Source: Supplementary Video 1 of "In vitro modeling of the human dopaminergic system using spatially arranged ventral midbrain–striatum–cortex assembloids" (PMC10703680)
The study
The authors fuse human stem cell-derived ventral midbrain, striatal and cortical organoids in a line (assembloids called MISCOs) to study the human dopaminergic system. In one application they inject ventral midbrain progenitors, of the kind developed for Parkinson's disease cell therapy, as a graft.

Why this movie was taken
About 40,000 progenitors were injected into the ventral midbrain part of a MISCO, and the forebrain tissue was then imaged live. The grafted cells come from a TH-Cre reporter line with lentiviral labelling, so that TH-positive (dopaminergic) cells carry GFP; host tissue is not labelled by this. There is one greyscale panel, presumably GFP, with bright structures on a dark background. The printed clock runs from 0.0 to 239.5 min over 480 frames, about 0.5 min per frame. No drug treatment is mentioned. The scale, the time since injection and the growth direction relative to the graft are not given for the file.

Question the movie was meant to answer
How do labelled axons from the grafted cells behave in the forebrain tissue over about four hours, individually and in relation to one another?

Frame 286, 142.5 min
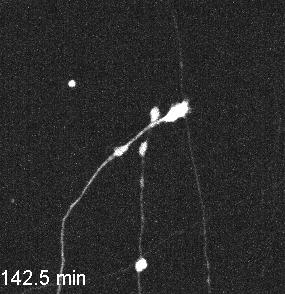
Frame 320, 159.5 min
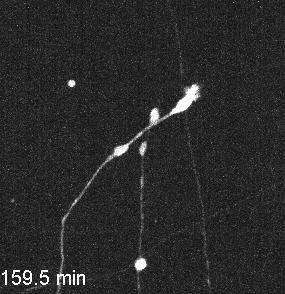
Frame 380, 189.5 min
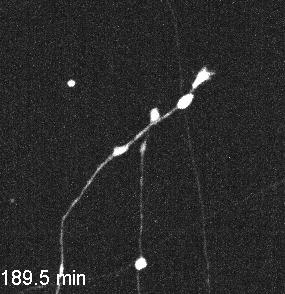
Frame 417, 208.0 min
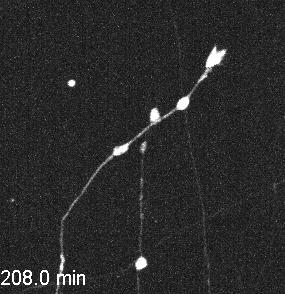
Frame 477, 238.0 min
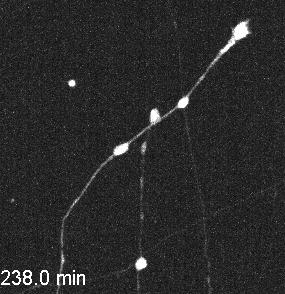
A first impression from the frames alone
The stalled lobe stays bright while the axon it supposedly belongs to fades beneath it. After the cones separate, the lobe stays compact and bright, with a broad base on the follower's shaft. The neighbour's oval shrinks and dims, and the connecting thread falls to the limit of detection. A cone fed only through that thread might be expected to dim too, although a sealed compartment could hold GFP for hours. Three readings fit: the lobe is the neighbour's isolated cone, it is a side branch of the follower, or the two axons became continuous. The identity of the 'stalled neighbour' therefore remains open.

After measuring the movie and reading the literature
Stalled axon tip stays bright beside its crosser
In the single crossing filmed, a bright knob stays put for over an hour and a half where one grafted nerve fibre grew across another, and it is probably the shrunken tip of the crossed fibre, whose thin stalk dims but never quite disappears.

This is one crossing in one movie (1 of 1), in one colour, so whose cytoplasm fills the lobe cannot be tested directly.

Two graft axons meet. The follower's growth cone reaches the neighbour's shaft, climbs it and leaves to the upper right. A compact lobe remains against the follower's shaft; below lies an oval swelling on the neighbour's axon. The first reader saw the lobe stay bright while the oval and thread faded.

That contrast is seen. From frame 286 to 480 the lobe's clipped intensity wanders between 16.6k and 18.1k without a steady trend, while the oval falls to 38%. The lobe is saturated, so changes of 10-20% are hidden, but simulation shows that an oval-sized fade would have been obvious. Part of the fading is general: a separate faint axon loses 27% late, like the neighbour's shaft. The thread does not vanish. None of about 1,600 empty positions matches it in any of five late windows, and it runs to the follower's shaft at the edge of the lobe's base. Whether it continues across into the lobe is not visible.

I infer, at about 80%, that the lobe is the neighbour's own stalled cone. It sits about 4 px from where that cone was last seen alone, and that cone was already shrinking, 247 to 132 px, before the masks merged; the lobe is about 90 px. The follower's shaft later moved 1.6 px without carrying the lobe. Against this, the two cones are one mask for about 80 minutes, the follower could have filled the same site, and the dip between lobe and follower shaft becomes a shoulder later. A faint wisp I first counted as the neighbour's filopodium failed its background test and is dropped. A follower branch therefore keeps about 14%. Continuity of the axons keeps about 3%: the lobe shows a transient 8% rise, not sustained.

Why the lobe stays bright is untested. A thick compartment with a narrow neck should lose GFP slowly; the neighbour's lower bulb also stays bright beside a dimming shaft, though the follower's swelling B shrinks. Even cut axons remain intact for about 3 h in zebrafish. So the premise that the lobe ought to fade is weak.

Fig. 5f pictures the event and labels axon-axon interactions; I found no discussion of the lobe there, in Extended Data Fig. 9 or in the supplement text I could read. Contact followed by extension, collapse or retraction is known in live zebrafish axons. What is left is a single human graft example, of modest interest.

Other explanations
(a) Side branch or left-behind remnant of the follower's cone, about 14%. For: broad contact with its shaft, becoming more continuous; one bright mass during the merge; the follower leaves other swellings (A, B). Against: site and size match the neighbour's cone; the neighbour's cone would have to vanish inside the merge. Failure to elongate in 95 min is weak evidence.
(b) The two axons became continuous, about 3%. For: contact; a transient 8% rise in clipped lobe intensity and in saturated pixels. Against: the rise is not sustained; no content-exchange test exists.
(c) Other or unclassifiable (for example unlabelled debris or two tips together), about 3%.
Severed-and-sealed cone is a sub-case of the best explanation (roughly 5% overall): thread very faint, but still present in all five late windows. A thread does not prove an open lumen.
Artefacts: clipping hides small lobe changes but not an oval-sized fade. General dimming explains much of the shaft's late loss, since a separate axon loses a similar share, but not the oval's 62%. Drift and global focus: bead steady. Local sinking of oval and thread out of focus under the follower is untested.

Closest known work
Nearest: PMC2278142 (opened, passages). Live zebrafish midbrain axons: growth cones that contact neighbours normally keep the contact and extend along them (11 embryos, 32 growth cones); after TAG-1 knockdown they touch and then retract, with one described collapse. Same: live growth cone-axon contact with differing outcomes. Differs: fish, intact embryo; no cone seen parked at a crossing while its axon dims.
PMC3705140 (opened, passages): NG108-15 growth cones can collapse into a halt with a stationary central domain. Same: halt without retraction. Differs: cell line, no crossing.
PMC5478281 (opened, passages): mouse olfactory axon shafts zipper, entangle or simply cross. Differs: shafts, not a stalled cone.
PMC3780720 (opened, passages): cut axons stay intact about 3 h in zebrafish, 1-1.5 days in mouse. Shows a detached piece could persist through this movie. Differs: laser cut, peripheral nerve.
PMC10703680 (opened): source, pictures the event.
Left as new: only this single human graft example with the lobe/oval/thread brightness comparison.

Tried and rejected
Wisp above the lobe as the neighbour's leading filopodium: marginal at frames 281-330 (14.3 against background maximum 13.6), within background from frame 331; withdrawn. Gap between the prongs as a marker of separation: ambiguous through the merge. Clipped-ellipse fits: unstable, failed on the oval. Co-movement correlations, -0.43 to 0.16, no stronger than with the bead: uninformative. First bead measure: window missed the bead while it drifted, replaced. Lobe box intensity at frames 131-280: contaminated by the follower's cone. Searches for axon shedding, cone remnants and neurite fusion returned no matching case among the results read; absence from this search is not proof of novelty.

